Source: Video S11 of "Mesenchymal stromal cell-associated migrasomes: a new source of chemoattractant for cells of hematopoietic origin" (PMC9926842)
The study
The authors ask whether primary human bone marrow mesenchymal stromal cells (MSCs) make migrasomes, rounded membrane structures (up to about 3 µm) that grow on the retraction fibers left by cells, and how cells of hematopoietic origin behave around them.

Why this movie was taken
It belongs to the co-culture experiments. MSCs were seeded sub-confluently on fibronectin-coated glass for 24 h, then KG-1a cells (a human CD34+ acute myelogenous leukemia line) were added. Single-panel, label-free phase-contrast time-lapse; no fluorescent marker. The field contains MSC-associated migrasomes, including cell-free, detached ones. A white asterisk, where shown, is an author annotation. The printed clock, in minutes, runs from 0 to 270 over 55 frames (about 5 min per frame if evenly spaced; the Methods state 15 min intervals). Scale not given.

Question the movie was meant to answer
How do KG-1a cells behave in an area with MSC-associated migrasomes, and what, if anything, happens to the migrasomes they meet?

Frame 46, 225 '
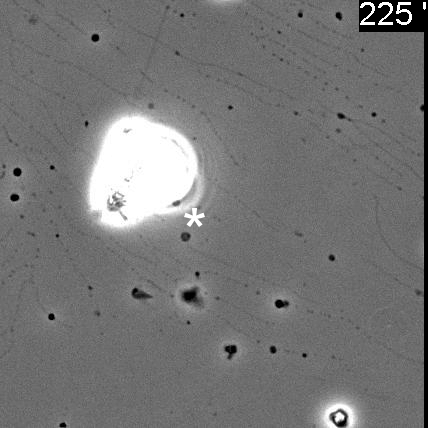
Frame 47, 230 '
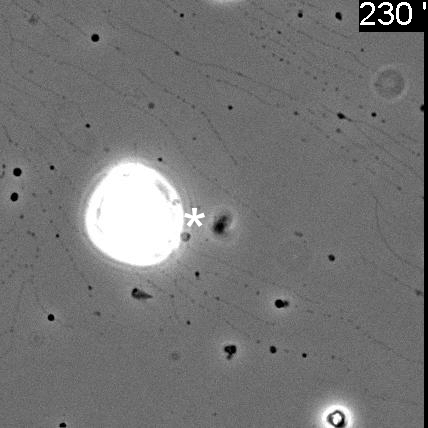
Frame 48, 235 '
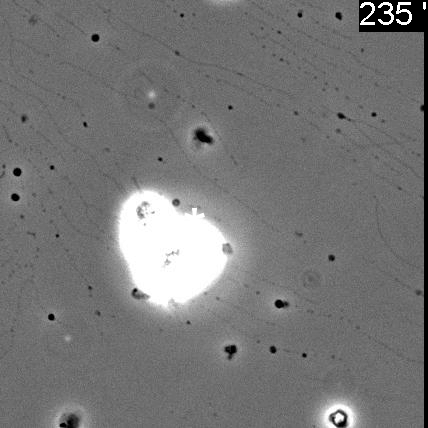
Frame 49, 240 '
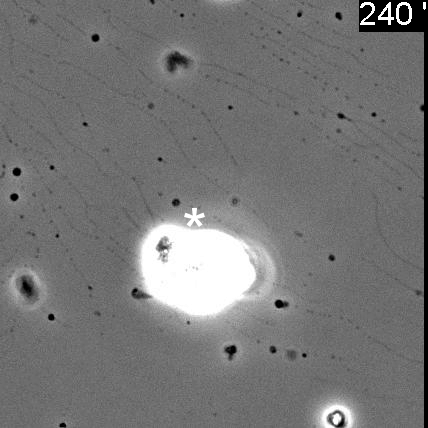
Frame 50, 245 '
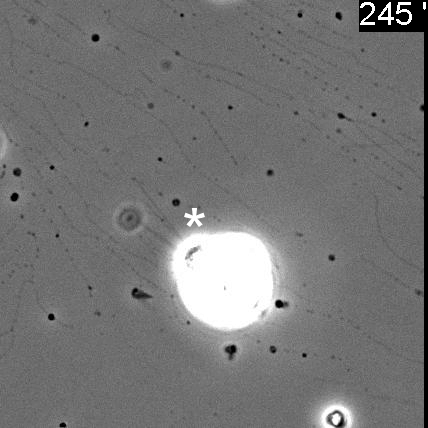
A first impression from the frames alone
The vanished marked body may have been carried on the cell's front and released instead of eaten. Seen: at 230 min the second body is a grey, slightly angular disc at the cell's edge. At 235 a disc of similar size and tone sits at the advanced front. At 240 it is gone from there and a free, pale ring of similar size appears just outside the cell. A small body lies farther out at 245 and is blurred at 250, as if leaving the focal plane. Inference: these could be one object, picked up, carried about half a cell width and shed. This sequence competes directly with internalization. The ring could also be an unrelated floater and the front structure a ruffle.

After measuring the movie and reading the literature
Marked body perhaps carried; release not shown
In one event in one film, a marked particle may have stuck to the front of a crawling leukemia cell for a single frame, but the film does not show whether it was then swallowed or dropped, and the loose particle seen nearby afterwards does not match it.

Two tests the claim needs cannot support it. Entry into the cell cannot be seen, because 85-93% of its outline is saturated [27]. The proposed release was tested and failed: the ring of frame 49 is 6.6 px wide with about a third of the marked body's integrated darkness, and the bodies of frames 50 and 51 match neither it nor each other [9, 27, 36]. The ring's closeness is suggestive, but it was noticed afterwards, and floaters are common [19].

What is seen is one event in one cell. A marked body about 9 px wide stays put until the cell touches it at frame 47. Its site is then covered, and is bare glass when uncovered [9, 36]. At frame 48 a rimmed grey disc sits on the front, 44 px farther on, where no static body lies [3, 27]. A floater is unlikely to land there by chance (0.02-0.04 per frame [19]).

That the disc is the marked body is inference, at about even odds. Its 9.8 px diameter matches the body on open glass. But the halo shrinks bodies: measured the same way, the marked body is 6.1 px at frame 47, and deeper than the disc [36]. My rim search found 1 unassigned migrasome-sized spot in 14 frames, yet missed at least three contacts visible by eye [27]. A ruffle remains a serious rival.

Passing over bodies mostly leaves them alone. Of 11 swept bodies with a readable end state, 8 stayed and 3 left; 0 of 33 unswept left (p = 0.012, post hoc; 0.058 without any one of the three) [19, 36]. One of the three probably was dragged: a body of identical size appears about 18 px along the wake [19, 36]. The upper marked body, touched at the edge, stayed [9, 36]. So an empty site alone does not prove uptake, but this rests on one dragged body.

In other films, 0 of 3 co-cultures showed front carriage followed by release. In S9 one loose body kept 6-38 px from a KG-1a rear over frames 11-15, following its reversal [33]. In S10 the wake body is too large to be the tagged one [27]. In S12 the marked bodies that could be followed were still there after hematopoietic cells passed [37]. S8, without KG-1a, shows bodies turning into grey discs by themselves [39], so that look is not specific to contact.

The paper concludes absorption [17, 18]; Fig. 5 H and K do not show this event [38], and Fig. S7 could not be displayed [21]. The nearest opened paper, a review, already says detached migrasomes may attach to other cells and be transported [32]. What remains is a small caution about one event, compatible with later uptake.

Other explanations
1. Taken up at once or after brief carriage (authors' conclusion). For: site emptied, no matching free body seen later. Against: no frame shows entry; interior saturated [27]. Eventual uptake about 0.5 (judgement), compatible with carriage.
2. The disc is a ruffle or cell-surface bulge. For: ruffles occur at this front, e.g. frame 49 [2]; the disc is less deep than the marked body and larger than it in the halo [36]. Against: compact, with a rim [3]. About 0.35.
3. The disc is a floater. For: floaters are common [19]. Against: 0.02-0.04 expected on the leading rim per frame. About 0.1.
4. The frame 49 ring is the shed body. For: 47 px away, and a chance floater within 50 px is unlikely (0.01; 0.04 within 75 px; roughly double at the later rate) [19]. Against: too small, too faint, no continuous path [9, 27, 36]. About 0.05.
5. Burst, or wiped off and drifted away between frames. Not excluded, about 0.2. 
6. Spontaneous detachment. The paper reports it in S8 (Fig. 5C) [16]; here 0 of 33 unswept bodies left [19] and the loss coincides with contact, so unlikely alone.

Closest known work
PMC9926842 (source; opened, passages read): same cells and movie; concludes absorption; carriage not mentioned in the passages read.
PMC12916279 (review; opened, passages read): nearest statement. Detached migrasomes can be phagocytosed or endocytosed 'or attach to the surface of other cells' and be transported [32]. Left as new here: at most one possible single-frame example on a KG-1a front, plus one small body probably dragged.
PMC9023195 (review; opened, passages read): migrasomes are engulfed or rupture; mechanisms of recipient interaction unclear [34].
PMC10165304 (review; opened, passages read): repeats the source's uptake claim [31].
Searches [23-26, 28-30] returned no closer title; papers seen only there were not opened. Exosome surfing on filopodia is recalled, not found.

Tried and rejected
Frames 49-51 bodies as the marked body: rejected on diameter, darkness and path [9, 27, 36].
Wake body (209,288) as the marked body: rejected on size; matches the small body from (197,274) [36].
Size match of marked body and disc inside the halo: tested on request; came out against (6.1 vs 9.8 px) [36].
S10: a body in the KG-1a wake, frames 20-22, after the tagged body vanished: 16-17.7 px against 11.0-11.5 px, so not the same body [27].
S9: the large body at (57,500) looked dragged; it was covered and reappeared within about 4 px [33].
S12: followed-up contacts at higher magnification; no front carriage seen [37].
First floater detector counted slow static bodies; replaced [8, 19].

